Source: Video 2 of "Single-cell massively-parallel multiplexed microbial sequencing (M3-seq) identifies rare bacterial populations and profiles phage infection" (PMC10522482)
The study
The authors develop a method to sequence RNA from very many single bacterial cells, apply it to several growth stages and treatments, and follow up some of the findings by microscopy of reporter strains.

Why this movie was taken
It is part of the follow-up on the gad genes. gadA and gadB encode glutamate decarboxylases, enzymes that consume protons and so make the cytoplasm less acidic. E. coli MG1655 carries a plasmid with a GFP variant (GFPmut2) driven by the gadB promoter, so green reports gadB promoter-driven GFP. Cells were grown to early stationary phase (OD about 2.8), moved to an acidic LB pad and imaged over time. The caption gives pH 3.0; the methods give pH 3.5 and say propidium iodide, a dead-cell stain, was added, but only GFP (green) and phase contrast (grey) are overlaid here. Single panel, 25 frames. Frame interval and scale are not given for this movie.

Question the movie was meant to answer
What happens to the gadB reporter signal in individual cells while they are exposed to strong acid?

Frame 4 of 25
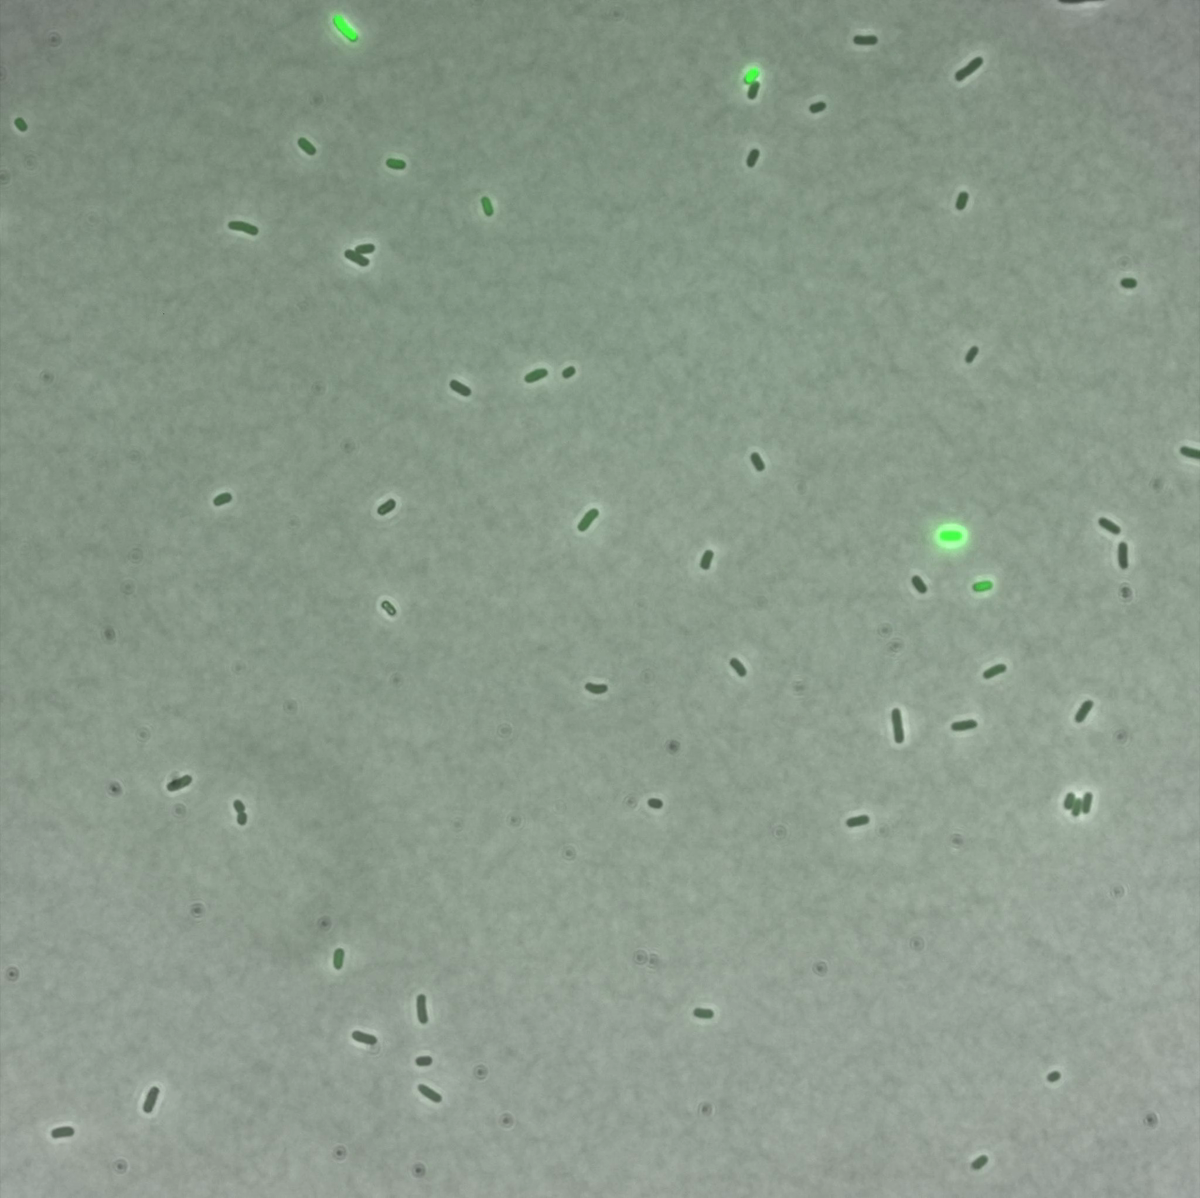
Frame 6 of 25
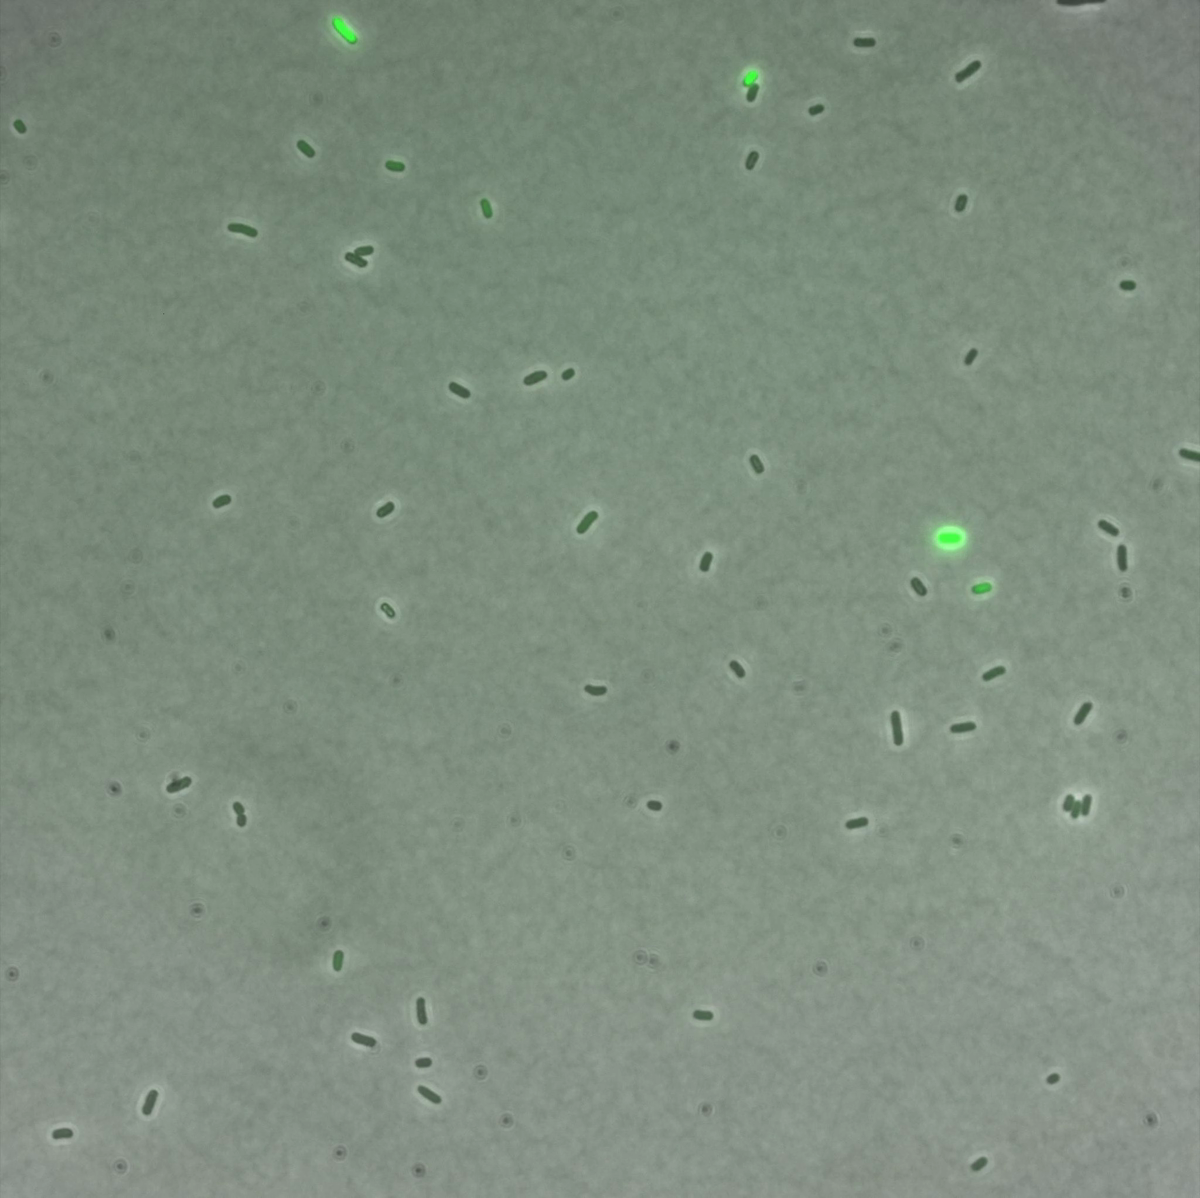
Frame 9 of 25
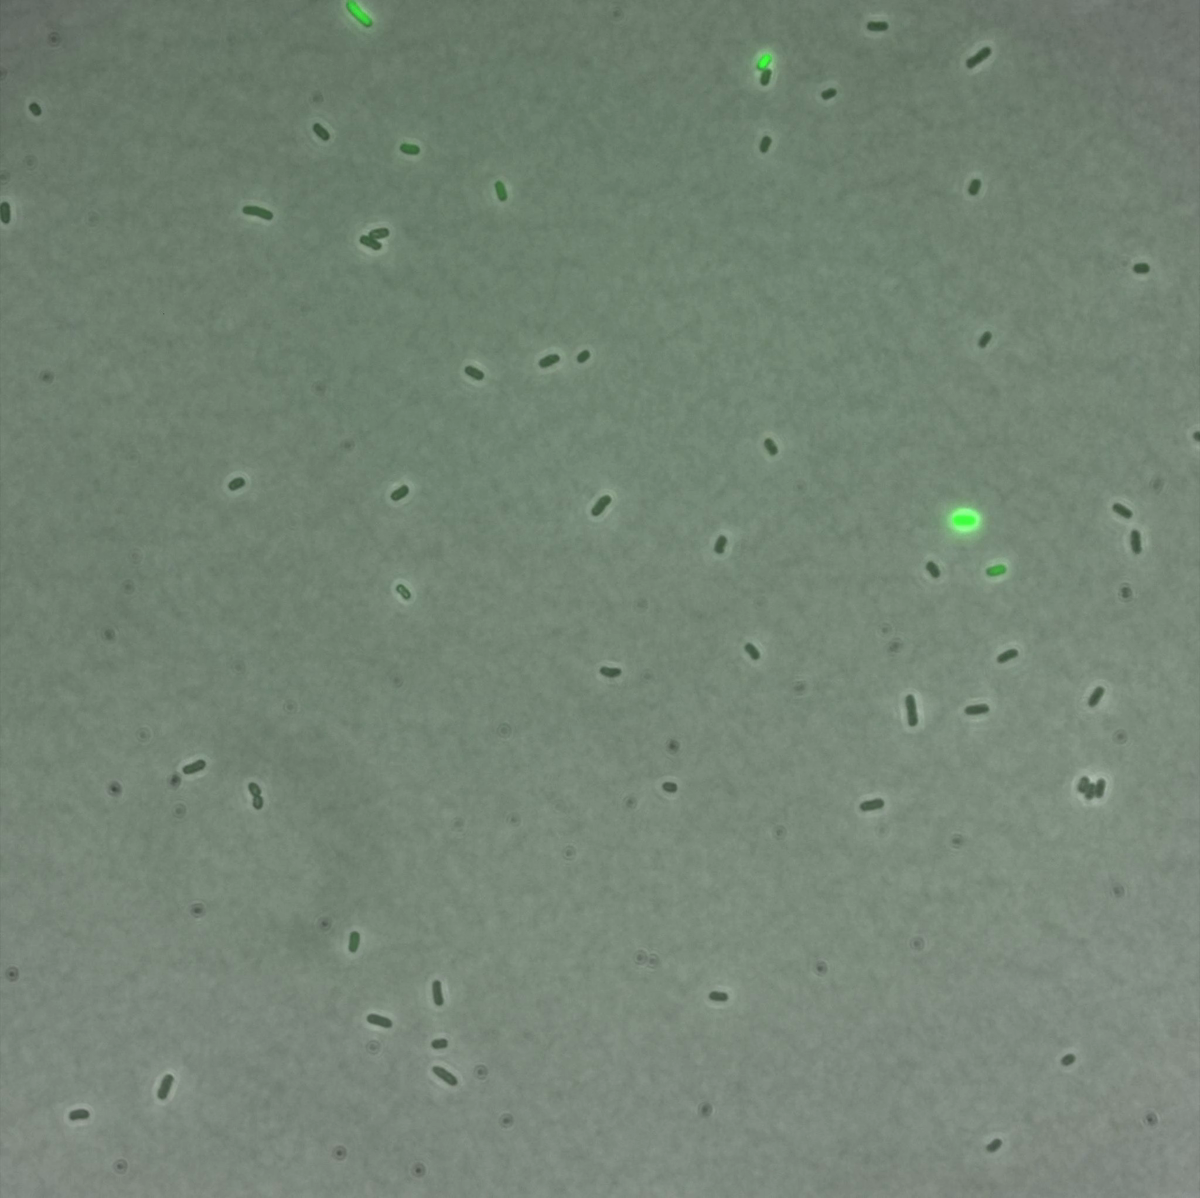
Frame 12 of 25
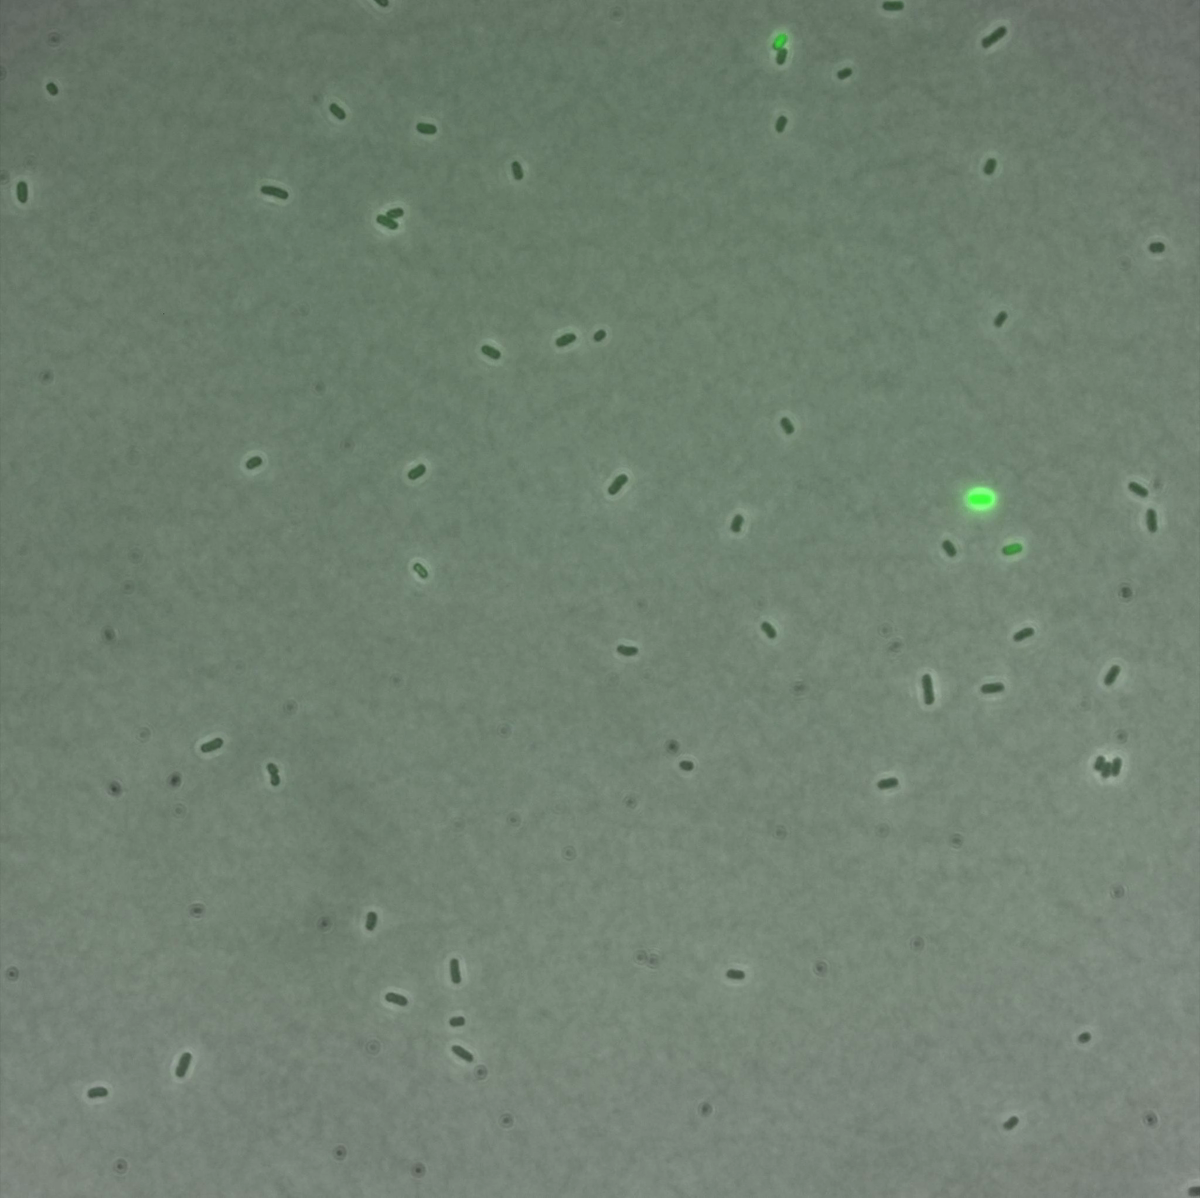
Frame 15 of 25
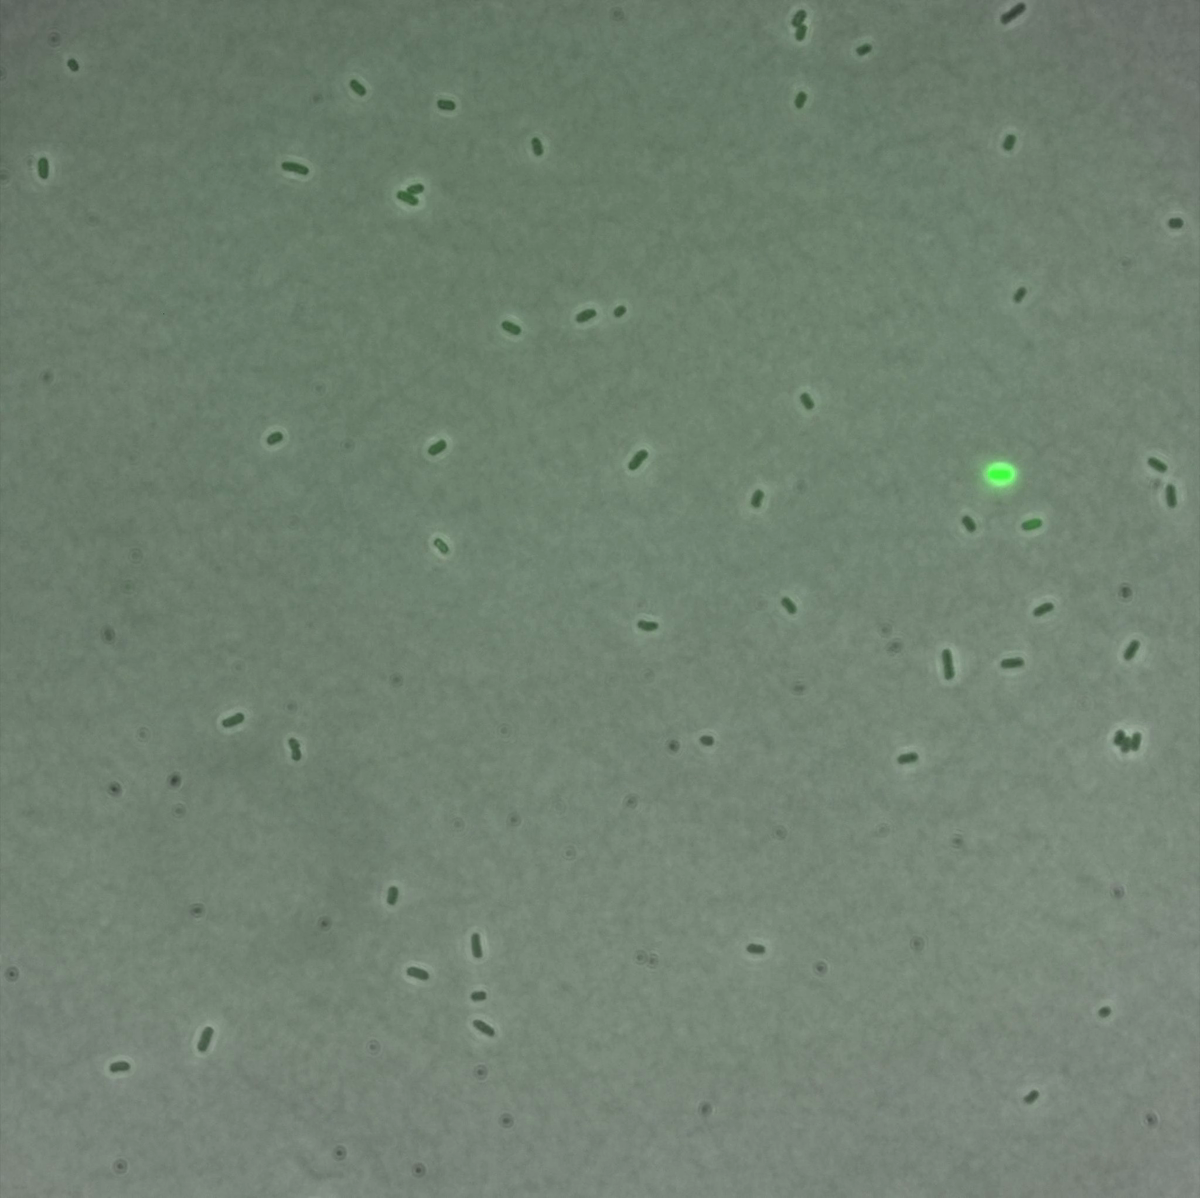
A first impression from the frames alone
Acid failure has ordered steps: the interior pales as GFP is lost, then the rod darkens again, shorter and grainy, without bursting. Seen in frames: many rods become pale inside for a frame or two, then turn phase-dark again at about 10-12% shorter length and stay that way. Where GFP is present, it vanishes at the paling step. Darkening alone could pass for recovery, but the lasting shortening and missing GFP argue against that. Established knowledge: GFPmut2 is acid-quenched, and many proteins precipitate at low pH. Inference: the envelope or pH control fails first, and turgor loss with protein coagulation follows. The brief pale phase is not explained by the background and could mark swelling, redistribution or real loss of dry mass.

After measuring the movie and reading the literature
Acid-exposed bacteria swell briefly, then shrink for good
In one movie of E. coli in strong acid, 43 of 49 tracked cells suddenly became about 10% shorter, each at its own moment and without visible bursting; most (30 of 41 testable) first swelled, usually turning pale for a frame or two, and the eight that had clear green signal had lost nearly all of it by then.

What is not known comes first: no PI, pH, voltage or mass channel is available and the paper lists this imaging as N=1, so the mechanism is inferred. What is seen is a sudden change of shape in individual bacteria.

I tracked 49 rods using red and blue as phase contrast. In 43 the rod shortens abruptly, most often after frame 8 but anywhere from 3 to 17, and 29 followed to the end stay at 0.87 of their starting length. The same detector finds 0 of 69 in the recovery movie.

Just before it shortens, the average cell is 6% longer, 7% wider and 13% paler than two to three frames earlier. The first reader's pale phase is therefore mostly a swelling. Cell by cell, 30 of 41 lengthen by more than 2% at a fixed threshold, and 28 both lengthen and pale, against 0 of 85 earlier windows. But 11 of 41 do not lengthen and 11 of 43 have no clear dip; either their swelling fell between frames or they skip it. Display fading affects all cells early on, so slow paling alone means nothing, but shuffling event times abolishes the dip and the step.

GFP comes first where it can be measured. In all eight cells with clear GFP and an event, 84-100% has gone by the last long frame; the fall starts 1-9 frames before shortening. In cell 2 GFP vanished while the rod was full length, but it left the field. Cells with faint GFP do not give reliable timing, and some disagree. The brightest cell keeps its GFP and shape, although it is saturated.

The simplest account is that pH control fails and GFP is quenched or denatured, water enters and dilutes the interior, then the envelope leaks or turgor is lost. Darkness summed over the cell is unchanged while swollen and falls with shortening, compatible with this but not a mass measurement. Leakage of GFP through an already open envelope remains a real rival. Coagulation is weakly supported: grain rises modestly, in the control cell too.

The paper reports the GFP loss and plots it against time of death in Extended Data Fig. 6i, not the shape change. The nearest result is complement killing, with 5-10% swelling just before inner-membrane failure; LL-37 gives shrinkage at GFP loss and permeabilisation. What is left as new is the combined order in acid, in one field: a new case of a known kind.

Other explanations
1. Focus/display artefact (under 5%). Background falls 190 to 110 and all cells lose contrast in frames 1-8, including cell 22: this explains slow paling, not dips and steps at each cell's own time, which vanish when event times are shuffled. Near pairs are no more synchronous than others (p=0.18).
2. Protein or nucleoid rearrangement makes the pale core (about 20%, can coexist). For: pale core with dark rim. Against: outer edges move out in 30/41.
3. Envelope permeabilised first, GFP leaks out, shrinkage follows (about 30%, overlaps the main account). For: GFP already gone at the pale frame; 11/41 without swelling. Against: swollen state and conserved integrated darkness in most. PI would decide; not available.
4. Pad drying or hyperosmotic shrinkage (under 5%): should be gradual and shared.
5. Bleaching (under 3%): losses are cell-specific and locked to shape change; cell 22 keeps GFP, though it is saturated, which weakens this control.

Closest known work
Nearest: PMC11612287 (opened): complement-treated E. coli swell 5-10% just before inner-membrane permeation. Same: size and timing of a terminal swelling without bursting. Differs: agent, no GFP/pH loss; swelling plateaus at death, no shortening in passages read.
PMC5509375 (opened): LL-37; periplasmic GFP loss coincides with shrinkage, more shrinkage at cytoplasmic-membrane permeabilisation, attributed to osmolyte loss. Differs: peptide, periplasmic GFP, no swelling first in passages read.
LEFT AS NEW: both halves in one sequence, after cytoplasmic GFP loss, in acid.
Also opened, nothing on this in matched passages: PMC5686162, PMC6262077 (33), PMC2851621 (34), PMC8989999 (35; cites prediction of single-cell survival from gad expression), PMC13707565 (36). Ten open-access searches; closed or older acid-death work could hold it.

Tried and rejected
Half-maximum length could inflate when a cell pales: fixed-threshold and gradient edges still show swelling, but in fewer cells (30/41 rather than 32/41). 'Every cell pales' was narrowed: dip in 32/43. My first comparison with Video 1 used a different criterion; rerun with the same detector. My first onset range (2-9 frames) was wrong; the traces give 1-9. Acid front: no x/y gradient. Size vs event time: rho -0.14, n.s.; initial GFP vs event time: rho 0.31, p=0.04, weak. GFP timing in the 7 cells with GFP 9-14 is unreliable and partly disagrees (15-70% left at the pale frame in six, 0% in one; 90% loss after shortening in cells 8, 18, 29 and 48), so they were not counted as support. Grain in Video 1 is not comparable (different display).

